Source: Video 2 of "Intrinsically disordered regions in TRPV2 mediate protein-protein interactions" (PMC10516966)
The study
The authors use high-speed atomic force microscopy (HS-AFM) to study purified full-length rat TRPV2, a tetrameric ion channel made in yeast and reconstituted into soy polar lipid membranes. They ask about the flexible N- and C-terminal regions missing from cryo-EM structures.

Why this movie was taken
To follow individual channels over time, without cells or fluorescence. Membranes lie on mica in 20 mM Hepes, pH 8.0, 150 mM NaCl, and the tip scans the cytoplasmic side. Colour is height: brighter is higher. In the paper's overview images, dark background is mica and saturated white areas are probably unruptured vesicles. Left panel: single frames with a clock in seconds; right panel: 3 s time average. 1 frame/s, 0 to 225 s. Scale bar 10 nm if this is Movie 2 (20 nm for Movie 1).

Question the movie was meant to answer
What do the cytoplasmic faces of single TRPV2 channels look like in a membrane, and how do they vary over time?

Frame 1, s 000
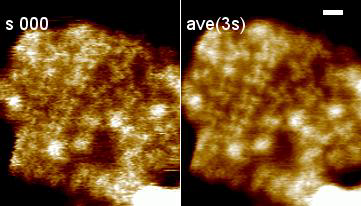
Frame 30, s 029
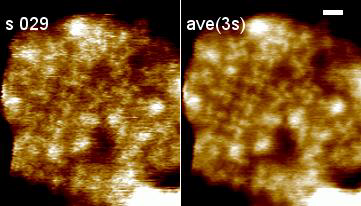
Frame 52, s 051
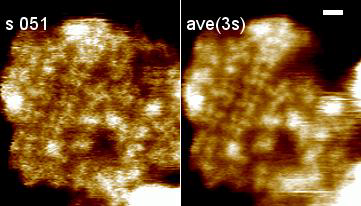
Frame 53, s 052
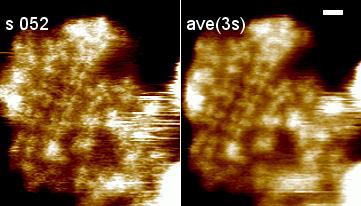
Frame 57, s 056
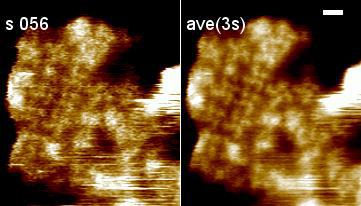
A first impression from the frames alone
The least crowded channel-sized top switches repeatedly between compact and diffuse, while packed pinwheels keep their form. Seen: this top grows to about 25 s, is diffuse around 40-51 s, nearly fades at 84 s, is low at 118 s, tall at 176 s, weak at 195-200 s, compact at 205 s and diffuse again by 212-225 s. It sits between two low areas for part of the movie. Inference: loss of neighbours may free the cytoplasmic skirt or tails to move or tilt, so crowding would restrain the lattice channels. One protrusion cannot establish this.

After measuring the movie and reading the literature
One isolated protein bump rises and fades
One isolated bump, possibly a channel, in a packed membrane slowly brightens and dims over nearly four minutes, but so do bumps with more neighbours, and the movies have too few isolated bumps to tell whether lack of crowding matters.

The reader saw a lone bump beside the dark hole swing between compact and diffuse while packed pinwheels held their form, and suggested that crowding restrains channels. Half of this survives.

The bump does change slowly. Registered on the lattice, its brightness goes from 164 to 194 display units by 25 s, to about 134 at 45 s, about 105 at 118 and 160 s, back to 153 at 176 s and 148 at 205 s, then about 110. Its smoothed variation is 24.9, against at most 9.0 expected from its frame-to-frame noise. The repeated switching is less secure: 7 peaks in clean windows, where noise alone gives up to 6 (p 0.02). There are no two levels, dimming is not simply spreading, and the near-disappearance at 84 s is overstated. Several pinwheel arms are much steadier, but not all.

It is not special, however. It is the most isolated of 23 separated sites yet only fourth in variability. Three sites with rings 17-22% empty vary at least as much in raw brightness. Raw variability is not significantly related to empty surroundings in the main movie (rho 0.14, 32 maxima; 0.34, p 0.11, 23 sites) or in any of four others. When the gap to its left deepened, its own detrended variability fell slightly, from 15.7 to 12.4 and 13.9.

Other results keep the idea alive. Dividing by brightness gives a lean towards emptiness (rho 0.40, p 0.061), resting on four isolated sites and weaker without the target (0.34, p 0.12). Correlations corrected for brightness are positive in three of four other movies, with few tops. I first thought bright rounded tops were a more variable class; the same normalisation removes that relation (rho -0.11), so I withdraw it.

The best statement is that individual tops change slowly by differing amounts, with crowding neither shown nor excluded as an influence. The cause (tilt, loose tails, added material or the tip) is untested, and the bump is not proven to be a channel. Brightness is not calibrated height.

The source paper's text, Figs 1-3 and S1-S2 do not report this. The general idea is in print for other proteins: edge FocA and GlpF tilt more, and SthK crystals begin changing at sparse borders. What remains new is one uncalibrated example. A proper test needs height-matched channels in dilute and dense membranes.

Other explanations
1. Fewer neighbours free the cytoplasmic skirt, tails or whole channel (0.22). For: target has the emptiest ring; normalised trend rho 0.40, p 0.061; partial correlations given brightness 0.18-0.26 (main), 0.73-0.74 (Video 3, n=13-17), 0.48-0.49 (Video 4, n=13-15), 0.28-0.37 (Video 5), about 0 (Video 1). Against: no raw relation reaches p<0.05 in 5 of 5 movies, and Video 1 leans the other way (rho -0.27, p 0.056); no rise within the target when its gap deepened; windmills by two voids in Video 6 keep their form (3 channels only).
2. Lateral wobble, streaks or noise as main cause (0.13). For: about 10 px wander; 7 peaks against a noise 95% limit of 6. Against: slow SD 24.9 against 9.0, and tracked maximum varies too.
3. Tip force, damage or loosely bound material (0.08). For: downward drift; authors' caveat. Against: recoveries in place. No force series to test it.
4. Two-state gating (0.02): no two levels in the trace.

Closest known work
Nearest: PMC12412613 (opened): FocA and GlpF at cluster edges tilt more than central ones. Same: fewer neighbours linked to less upright proteins. Differs: other proteins, tilt statistics, not fluctuation in time.
PMC6162275 (opened): SthK 2D crystals; lattice neighbours hinder ligand-driven change, which starts at borders.
PMC6927688 (opened): single CorA channels fluctuate between protrusion heights at low Mg2+.
PMC10516966 (source, opened): TRPV2 IDR flexibility and bridges, no crowding test.
Left as new: only an uncalibrated slow brightness change of one TRPV2-membrane bump. Other search hits were not opened.

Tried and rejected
Two-state mixture: no support. Streaks as sole cause: rejected outside the stated windows. Global gain: lattice brightness has rho -0.30 with the target. Gap-deepening test: null. A first cross-movie run with wrong scales for three movies was replaced by a check. The brightness-class explanation was dropped after normalising. Counting peaks as repeated switches was weakened by the noise null. The normalised measure uses the hole level as an assumed baseline, and it was tried after the raw tests.

